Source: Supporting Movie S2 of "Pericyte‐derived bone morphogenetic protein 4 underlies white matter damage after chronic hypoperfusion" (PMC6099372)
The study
The authors examine bone morphogenetic proteins in post-mortem human brains with small vessel disease, in cultured vascular and glial cells, and in mice with narrowed carotid arteries. They test what added BMP4 and its antagonist noggin do.

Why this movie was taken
It belongs to the differentiation assay on primary oligodendrocyte precursor cells (OPCs) from the cerebral cortex of 1- to 2-day-old Sprague Dawley rats. At about 70% confluency the cells were switched to differentiation medium (ciliary neurotrophic factor, triiodothyronine, B27), with or without recombinant human BMP4 added at the same time. Time-lapse on a Keyence BZ-X700; grey transmitted-light images, no fluorescent marker. Two unlabelled panels side by side: probably left without BMP4, right with BMP4, but the paper does not say. BMP4 dose for the movie is not given (1 or 10 ng/ml in the assay). The clock runs 00:00 to 50:00, apparently hours:minutes, about 10 min per frame. No scale bar.

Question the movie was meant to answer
How does the shape of OPCs change over time in differentiation medium, and does BMP4 alter it?

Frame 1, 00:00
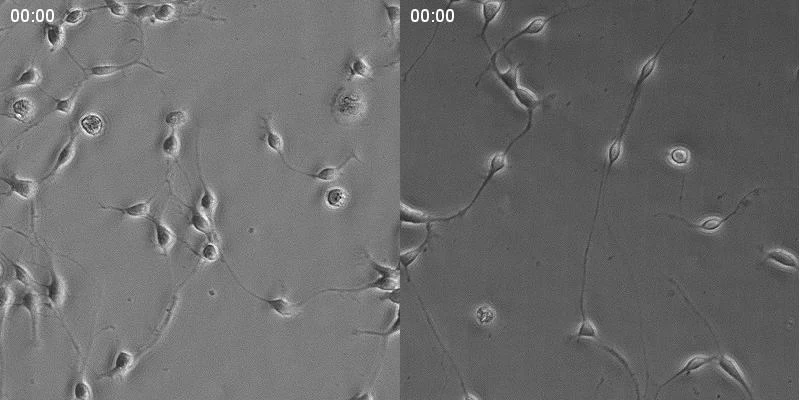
These are oligodendrocyte precursor cells (OPCs), the glial progenitors that renew the myelin-forming population. Their shape tracks their maturity: a precursor has a small soma and one or two long processes used for migration, and as it differentiates it extends many branching processes and eventually flat membrane sheets. In other work, thyroid hormone stops perinatal OPCs proliferating and lets them become oligodendrocytes (PMC5430791); CNTF is usually added to support their survival and differentiation. BMP4, signalling through SMAD1/5/8, raises Id proteins that oppose the oligodendrocyte programme, and Id4 alone can push OPCs toward astrocytes (PMC4884839). The movie asks whether BMP4 changes the route taken in differentiation medium.

At the start, both cultures still look like precursors. Most cells have compact, spindle or teardrop somata with one to three thin, sparsely branched processes, many reaching a neighbour, and no myelin-like sheets are evident. The two conditions have therefore not diverged in basic form, but the presumed control field holds roughly twice as many cells, with small clusters, while the presumed BMP4 field is sparser and its processes span longer gaps. That density difference precedes any response and could itself affect differentiation. A few rounded, process-free cells, some granular, sit in both fields; they may be dying, poorly attached or, for the smooth ones, preparing to divide.

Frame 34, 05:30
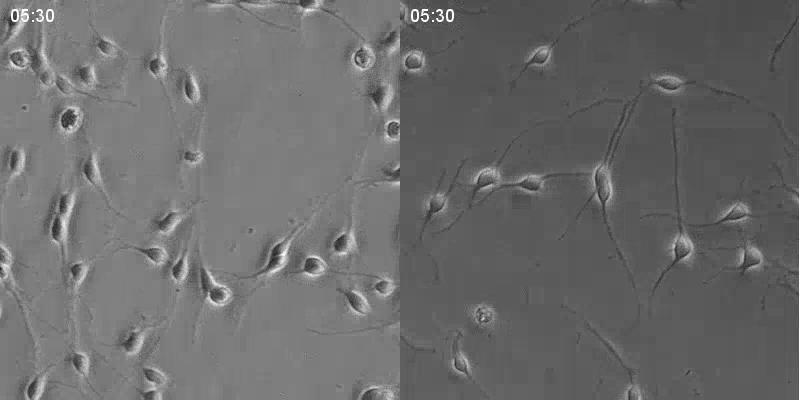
Both cultures are still behaving as motile precursors: over 5.5 h the cells reposition extensively, and most keep a compact soma with a few thin processes. Somata shift position and neighbours exchange contacts, so the opening clusters and chains dissolve and re-form. This probably reflects actin-driven process extension followed by microtubule- and myosin-dependent movement of the soma.

The presumed control is also proliferating. A central cell rounds at 03:00 and is two-lobed at 03:20, and three more, smooth and round by 03:30–03:50, are pairs by 03:50–04:00. Their daughters flatten and lengthen within about half an hour, so many cells have not yet left the cycle.

In the presumed BMP4 field, cells hold long processes across the gaps, and a few now carry three or more. The smooth round cell seen there at the start has respread within 20 min, so it was not dying; a granular one never moves and is probably dead. Neither field shows membrane sheets or clear astrocyte-like flattening, so no BMP4 effect can be separated from density yet.

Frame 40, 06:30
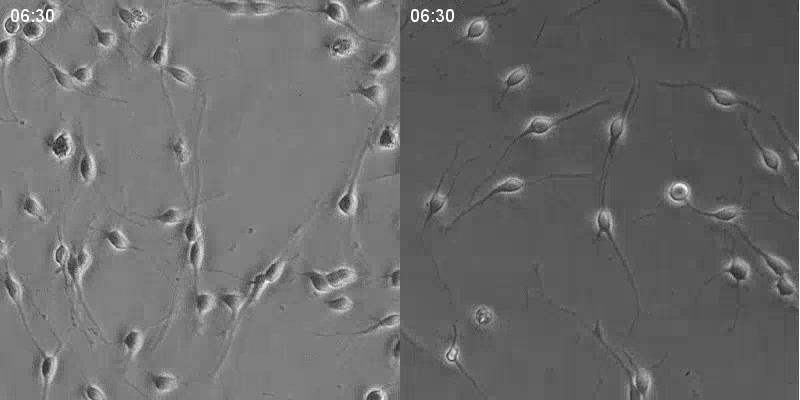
Some precursors in the presumed control continue to complete the cell cycle. A smooth round cell in the lower centre splits into two between 05:40 and 05:50, and its daughters flatten, lengthen and draw apart within about 20 min. A second cell, to its right, is round at 06:00 and a connected pair by 06:20–06:30. Differentiation medium has not yet arrested every cell, as expected if cell-cycle exit lags the signal.

In the presumed BMP4 field, two tightly apposed somata separate along a shared process. They are neighbours sliding past each other rather than new daughters: they were distinct cells at the start, met by 01:00, and have overlapped and parted since without rounding. OPCs thus use one another's processes as tracks. Nearby, a cell keeps its long straight process until 06:20, then by 06:30 has shifted along it and rounded up, leaving only a faint strand. Mitotic entry is likely, though detachment or early death is possible. Neither field shows sheets or flattening, so fate has not visibly diverged.

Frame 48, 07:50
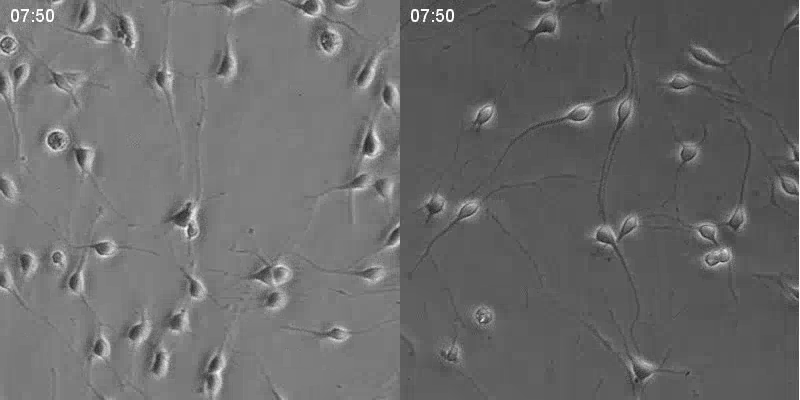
Precursors in the presumed BMP4 field are dividing too, so cell-cycle exit is incomplete in both conditions. The cell that had rounded by 06:30 was entering mitosis, not dying: it stays smooth and round at 06:40, is a flattening pair by 07:00, and by 07:10 its daughters have spindle-shaped bodies. They move apart over the next half hour, each with a short, forked leading end and a thin trailing process. One stops against a neighbour's soma. This probably reflects rapid rebuilding of polarised actin and microtubule arrays after cytokinesis.

Below them, a cell bearing several processes at 07:20 is round by 07:40 and pinched in two by 07:50. Several processes therefore do not by themselves mean a cell has left the cycle here.

Losses accompany divisions: near the lower left of the same field, a cell body turns shrunken and granular by 07:00, probably dying. Neither field shows sheets or astrocyte-like flattening, and these few divisions cannot establish a BMP4 effect on proliferation.

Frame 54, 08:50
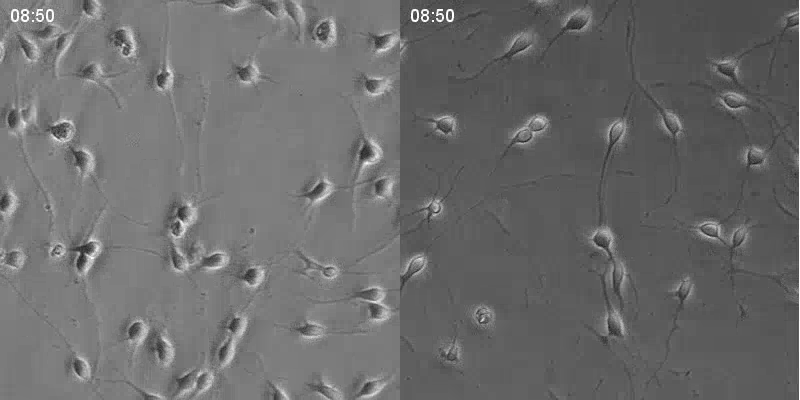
Precursors in the presumed BMP4 field can give up an elongated, bipolar shape, divide and begin rebuilding it within about an hour. The upper central cell holds two long processes at 07:50, releases one by 08:20, is smooth and round at 08:30, and is a pair at 08:40 whose daughters are already lengthening by 08:50. The previously pinched cell also completes division: its daughters separate by 08:10, and one migrates away behind a thin process.

Branching is reversible too. A three-process cell, probably a daughter from the 07:00 division, extends one leading branch, loses the other and becomes bipolar. This probably reflects selection of one branch as its soma advances. The daughter that had stopped against a neighbour slides past it, while the branched cell below moves up toward them.

In the presumed control, cells keep repositioning; one elongated cell becomes stubby and multipolar, possibly a migratory pause rather than maturation. Stable branching, sheets and astrocyte-like flattening are still absent from both fields.

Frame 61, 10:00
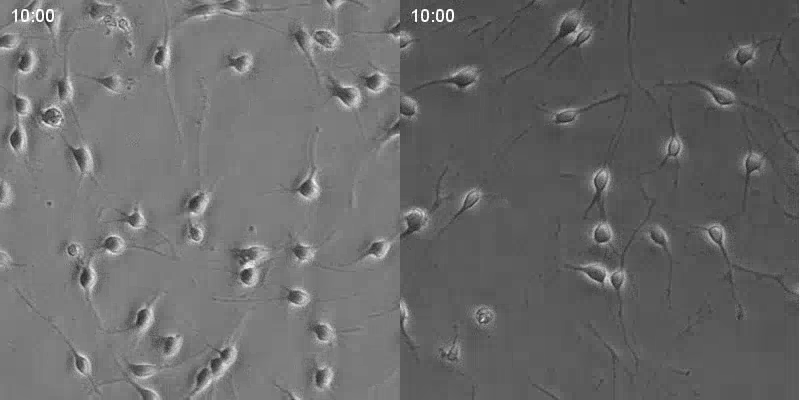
Two fresh daughters in the presumed BMP4 field polarise away from each other, so division also disperses these precursors. The pair born at 08:40 separates by 09:00. One daughter migrates off behind a short leading process; the other stays near the division site, extends a long process the opposite way and holds a three-cornered shape until 09:50. By 10:00 its soma has moved into the long process and the cell is elongated, again showing branching as a transient steering state, probably with process extension preceding actomyosin-driven soma movement.

The central cell in the chain withdraws its processes and is smooth and round from about 09:40, probably approaching mitosis. At the left edge, an incoming cell reaches a small-bodied, multi-process cell, whose soma is indistinguishable by 09:50 while its branches remain; overlap or engulfment are both possible.

In the presumed control, a granular cell breaks into scattered fragments by 09:40, so death occurs there too. Neither field shows sheets or astrocyte-like flattening.

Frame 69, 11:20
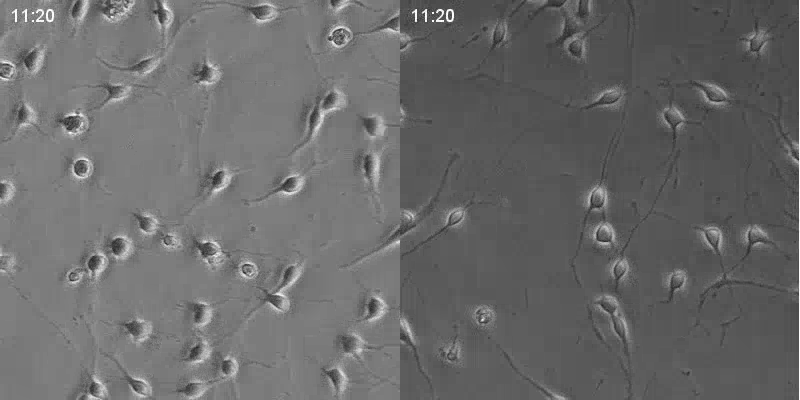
Precursors in the presumed BMP4 field are still dividing, with three divisions in 80 min. The upper left cell gives up its long process and is round by 10:30, pinched at 10:40 and a pair by 10:50; its upper central neighbour follows about 10 min later. A third round cell appears below the chain at 10:50, probably the elongated one that had lain beside it, and has lengthening daughters by 11:20. Added BMP4, if this is that field, has therefore not imposed rapid cell-cycle exit.

The chain's central cell, which I had suspected was approaching mitosis, stays compact without dividing, so it was more likely pausing.

The presumed control divides similarly: a cell round at 10:40–10:50 is a pair by 11:10, and its daughters part by 11:20, one against an elongated neighbour. Another smooth cell has just rounded. A few multi-process cells occur in both fields, but earlier reversals caution against calling this maturation; sheets and flattening remain absent.

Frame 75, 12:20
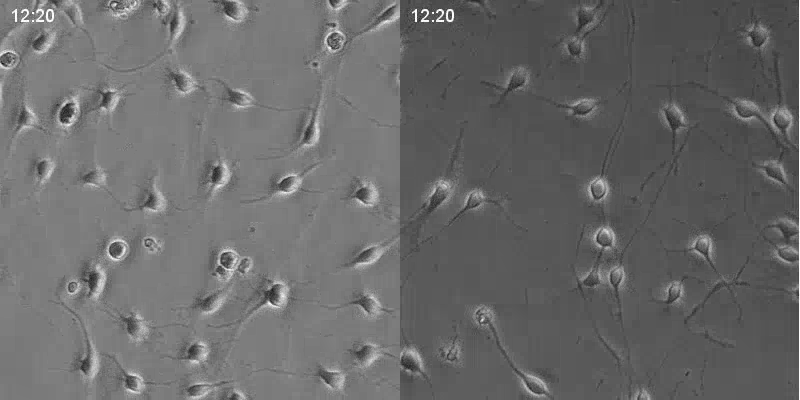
Precursors are still dividing and moving, but sister cells can behave differently straight after birth. In the presumed BMP4 field, the newest pair below the chain parts by 11:30: one daughter travels down and away, while the other stays beside the chain as a small angular cell. The two compact chain cells hardly move, consistent with a pause.

Two branched neighbours also diverge. One resolves into a bipolar cell and moves off; the other stays put, withdraws its long upper process by about 11:50 and sprouts several fine ones. This could be early branching or just probing for a direction, since earlier branches reversed. Another soma advances along its long process, whose tip meets a granular, probably dead cell; engulfment is not shown.

In the presumed control, the rounded cell divides by 11:40 and its daughters separate by 12:00; another cell has newly rounded, probably for mitosis. Neither field shows sheets or astrocyte-like flattening.

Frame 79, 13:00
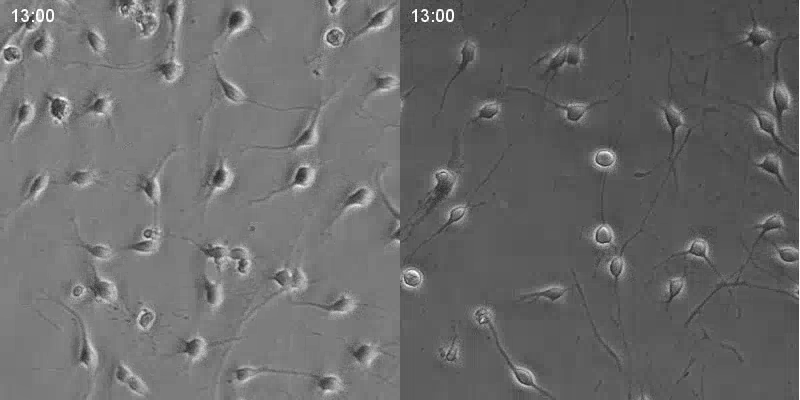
Precursors are still cycling between migration and division, and one apparent pause now looks pre-mitotic. In the presumed BMP4 field, the upper compact chain cell retracts its long upper process and is smooth and round by 12:50, so its stillness may have been preparation for mitosis; its lower neighbour remains compact. A round cell also appears at the left edge, but its origin is unclear.

The small angular daughter that had stayed beside the chain was only delayed: it sends a process away from the chain by 12:40, and its soma follows, leaving an elongated migrating cell. A three-process cell farther left withdraws its forked branch and becomes bipolar as its soma advances, more evidence for branching as steering.

In the presumed control, the newly rounded cell is a pair by 12:30, and its daughters elongate and part by 12:50. Another, round at 12:40, is a pair by 13:00. A nearby shrunken, irregular cell may be dying. Sheets and astrocyte-like flattening remain absent.

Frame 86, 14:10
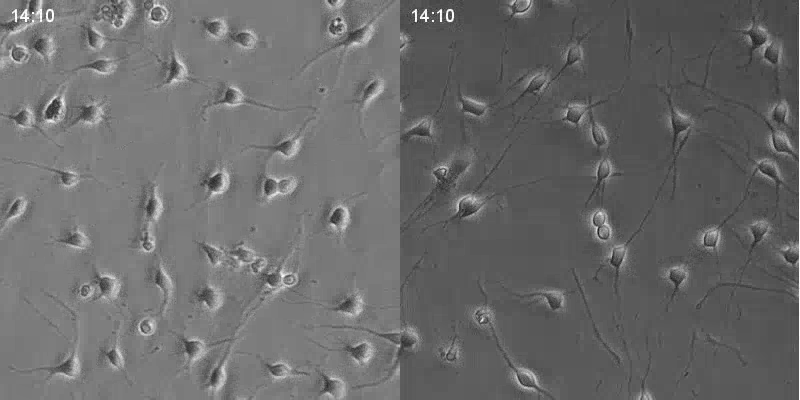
Precursors in the presumed BMP4 field complete four divisions, so the culture is still proliferating at 14 h. The upper chain cell is pinched by 13:10, and its daughters elongate by 13:40 and separate, one reaching the branched neighbour above. The lower daughter extends a side process, then largely withdraws it by 14:10, probably probing for direction. The lower chain cell becomes smooth and round by 13:50 and is a pair at 14:10, so its long compact phase, which I had read as a pause, ended in mitosis. The round left-edge cell proves mitotic, and an elongated right-edge cell goes from rounding at 13:20 to separated daughters by 14:00.

One branched cell nearby broadens into a triangular soma and stays put with several processes. This could be early maturation, though it may still reverse.

The presumed control divides too: one pair appears by 13:40, another by 14:00. Division in both fields argues against a large early BMP4 block; sheets and astrocyte-like flattening remain absent.

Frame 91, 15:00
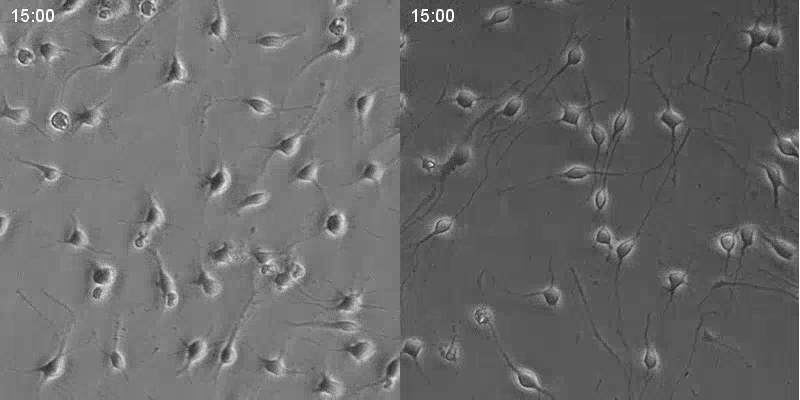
Daughters born around 14:10 quickly regain migratory shape, showing again that division feeds back into precursor movement rather than maturation. In the presumed BMP4 field, the lower chain pair becomes spindle-shaped, and by 14:40–14:50 the upper daughter is climbing the chain. The other stays against the neighbour below, as unequal in movement as earlier sisters.

Farther left, what looked like one large soma resolves into two slender cells by 14:20, which travel in opposite directions. No rounding precedes this, so they were more likely overlapping cells passing each other than new daughters. One advances along a long process already extended toward the chain, consistent with leading-process guidance of the soma. The branched cell beside the upper chain still holds its place and processes, but 50 min is too short to call this maturation.

In the presumed control, the 14:10 pair parts by 14:30, and one daughter later grows several fine processes. A granular cell at the left draws in from a pointed shape at 14:10 to a round one by 15:00 without dividing. Such active shape change suggests a live, debris-laden cell, perhaps a microglial phagocyte, rather than a dying precursor. Neither field shows sheets or astrocyte-like flattening.

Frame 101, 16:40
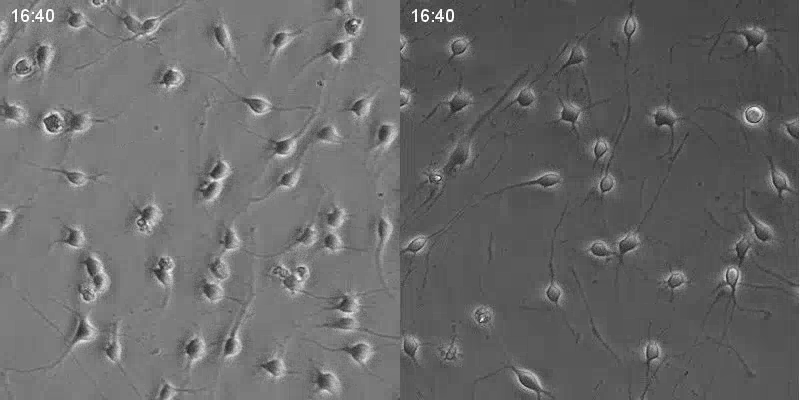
Precursors in the presumed BMP4 field are now mainly migrating and remodelling; I can follow no division to completion there. A horizontal cell meets the chain by 15:20–15:30, loses its process on that side and by 15:50 is moving back toward its opposite, longer process. This is probably contact repulsion, in which touch locally lowers protrusive signalling; in mouse brain, OPC filopodia likewise retract on meeting another OPC's (PMC5903643). Another cell climbs away along its long upper process, as in earlier leading-process guidance.

The branched cell beside the upper chain has kept its place and several processes through 16:40, strengthening the case for early maturation. Its neighbour to the right shortens a long branched arm and keeps shorter ones, so branch pruning continues. A smooth round cell appears at upper right by 16:40; its origin is unclear, so mitosis and detachment are both possible.

The presumed control still divides: one pair appears by 15:20, another cell, round at 16:10, pinches by 16:20, and a third, beside granular debris at the lower left, is round at 16:30 and a pair at 16:40. These counts are too small to indicate a BMP4 effect; sheets and astrocyte-like flattening remain absent.

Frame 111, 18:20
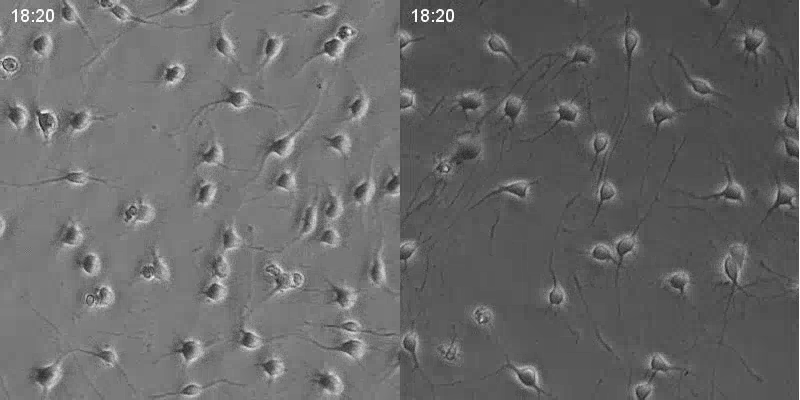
The round cell of uncertain origin in the presumed BMP4 field was mitotic: it is a flattening pair by 17:00, and by 17:30 the daughters have parted, one becoming bipolar near the division site and the other reaching the field's edge. Proliferation there had therefore only paused. The horizontal cell keeps retreating from the chain toward its long process, supporting contact repulsion, while a right-hand elongated cell moves up and becomes multipolar by 17:50.

More cells there now hold compact somata with short radiating processes, and the branched cells near the upper chain stay in place. This could be early maturation, or a non-migratory interval.

In the presumed control, I can follow no new division. A small multi-process cell becomes slender and elongated by 17:30, so branching remains reversible there too. Near the lower left, granular material seems to move with a shifting soma, suggesting adherent or engulfed debris, though neither is resolved. Neither field shows sheets or clear astrocyte-like flattening.

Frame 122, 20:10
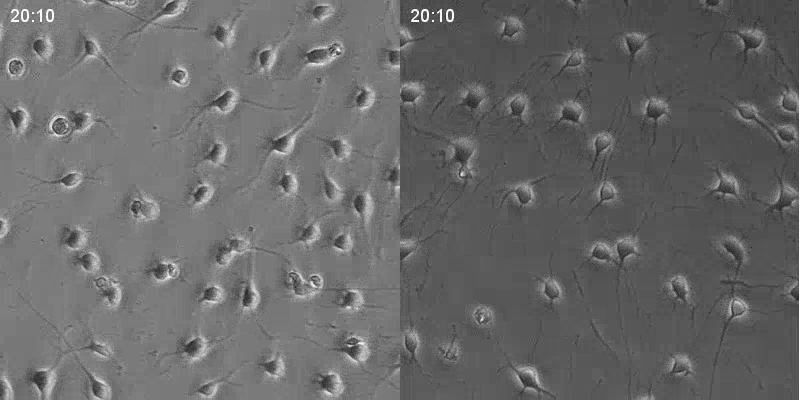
Migration in the presumed BMP4 field is giving way to a stationary, many-process form, and I can follow no division there. The horizontal cell stops retreating from the chain and becomes compact and branched, while the upper central cell broadens from a spindle into a triangular soma as its long lower process fades. Several neighbours keep short radiating processes in place, which strengthens the case for early maturation. The presumed control also has compact multi-process cells and is slowing over the same hours: about half of all somata moved clearly in any 10 min before 10 h, against roughly one in five or fewer now in both fields. Movement persists elsewhere: two overlapping cells at the right separate without rounding, the lower one keeping a long trailing process.

In the presumed control, a cell extends a straight process and its soma climbs it by 20:10, so leading-process migration continues there. A slender cell near the lower right probably dies: its processes bead, its body turns granular by 19:20, and bright material then sits on the adjoining soma. Adhesion or engulfment could explain this. A granular cell at the left stretches out, then rounds again by 19:50; it is alive and may be a phagocyte rather than a precursor. Sheets and clear astrocyte-like flattening remain absent.

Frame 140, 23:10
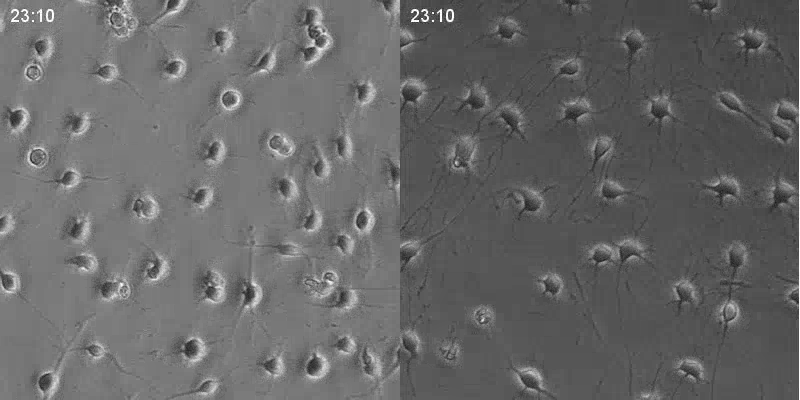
Precursors in the presumed BMP4 field are settling into a branched state. Over three hours most somata barely move, several broaden, and many keep a fringe of short, fine processes; the lower central cell changes from a teardrop to a polygonal, many-process form. No division is visible there. This persistence favours early differentiation over a brief migratory pause, but does not distinguish an oligodendrocyte from an astrocyte-like route.

The presumed control stays more dynamic, with about one soma in five still moving clearly in any 10 min against about one in fifteen beside it. A slender cell leaves a granular body, crosses a neighbour's process and migrates on, while the body passes to the soma below, so such debris is at least partly adherent. Near the lower right, a soma carrying granular material rounds at 21:20 and is two cells by 21:30, the debris staying with one; division is likely. Two formerly elongated cells have rounded by 23:10, one already two-lobed and so probably dividing. A granular round cell at the left wanders for over three hours and changes outline without dividing, more like a live phagocyte, perhaps microglial, than a dying precursor. Sheets remain absent from both fields.

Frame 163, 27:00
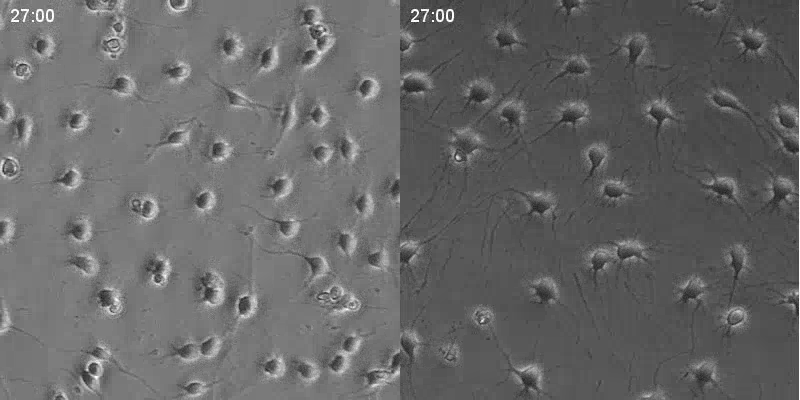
The two cultures now differ most in their cell cycle. Precursors in the presumed control divide in a burst, while those in the presumed BMP4 field stay put and branched, with no visible division. At least eight control cells round and split between 23:10 and 27:00: the two already rounded are pairs by 23:20, others near the lower right by 23:30, at the right by 24:10, at the lower left by 24:30 and 27:00, at the left edge by 25:30 and near the bottom by 26:10. Differentiation medium alone has therefore not stopped proliferation after a day.

Control daughters and neighbours still migrate. The horizontal cell lies against an incoming neighbour, then from 25:40 pulls away while keeping a long trailing process, possibly contact repulsion. Granular round cells at the left crawl and switch between round and pointed outlines without dividing, so they are alive, probably debris-laden microglia.

In the presumed BMP4 field, somata keep their places and fine processes, and one hooked cell becomes triangular. An oval cell near the lower right rounds up without dividing. Sustained cell-cycle exit there is plausible, but lower density could contribute, and fate remains unresolved because neither field shows sheets.

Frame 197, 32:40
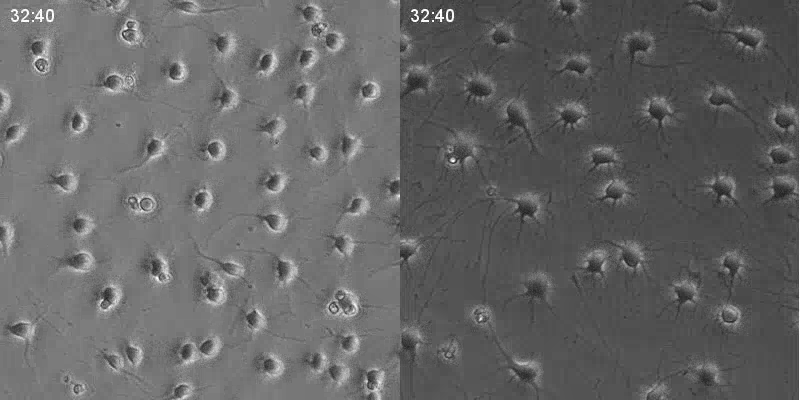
Most precursors in the presumed control are now stationary as well, although a minority still migrates and the cell cycle is not fully shut. A cell near the lower centre gives up its long upward process, is smooth and round at 28:00, and is a pair by 28:20. One daughter stays nearby; the other turns upper-left, extending a long leading process by 31:40. Around them, elongated cells in the centre and upper right shorten into compact somata with fine fringes, so this form is not specific to BMP4.

In the presumed BMP4 field, somata largely hold their places and more become polygonal with radiating processes, including the former central teardrop, which fits sustained early differentiation. I see no division there. The rounded lower-right cell stays undivided for over five hours, far too long for mitosis, yet keeps a smooth outline and a link to its upper neighbour, so it is more likely loosely spread than dying.

Granular round cells in the control keep crawling, and one settles against a live soma, more consistent with phagocytes than with inert dead cells. Neither field shows sheets or clear astrocyte-like flattening.

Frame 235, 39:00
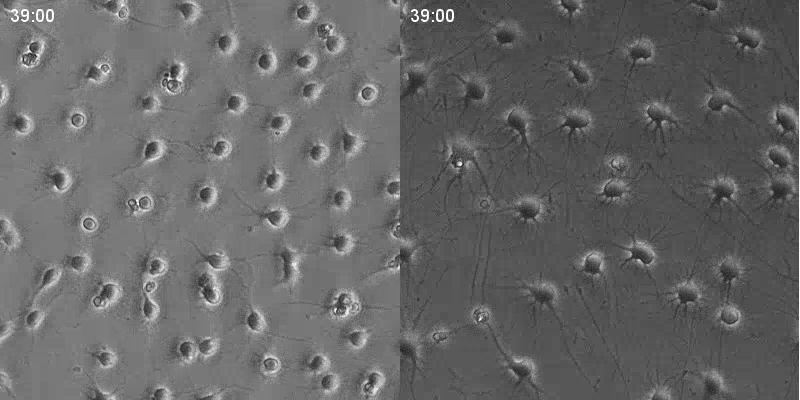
Both cultures are now mostly stationary, and the presumed control still divides. Near its upper left, a soma carrying granular material rounds at 34:20 and is two at 34:30, and by 35:50 one daughter has moved away and settled as a compact cell. A cell at the left is round at 35:30 and a side-by-side pair at 35:50; another at the lower-left edge rounds at 37:20 and divides by 37:50; a fourth, toward the lower right, is round at 37:50 and pinched at 38:00. At least two other control cells turn smooth and round by 35:50–36:50 and stay undivided at 39:00, too long for these mitoses. None shrinks or fragments and a faint fine fringe surrounds them, so they may be maturing oligodendrocytes whose arbors this contrast barely resolves.

In the presumed BMP4 field, persistent branching does not guarantee survival. The upper central cell stretches a process sideways from about 33:40, collapses to a small bright sphere by 37:40 and is granular by 39:00, probably apoptosis. Most neighbours hold position and keep radiating processes, some now forming fewer, longer, more distinct arms, which could be arbor refinement. Neither field shows clear sheets, so fate remains unresolved.

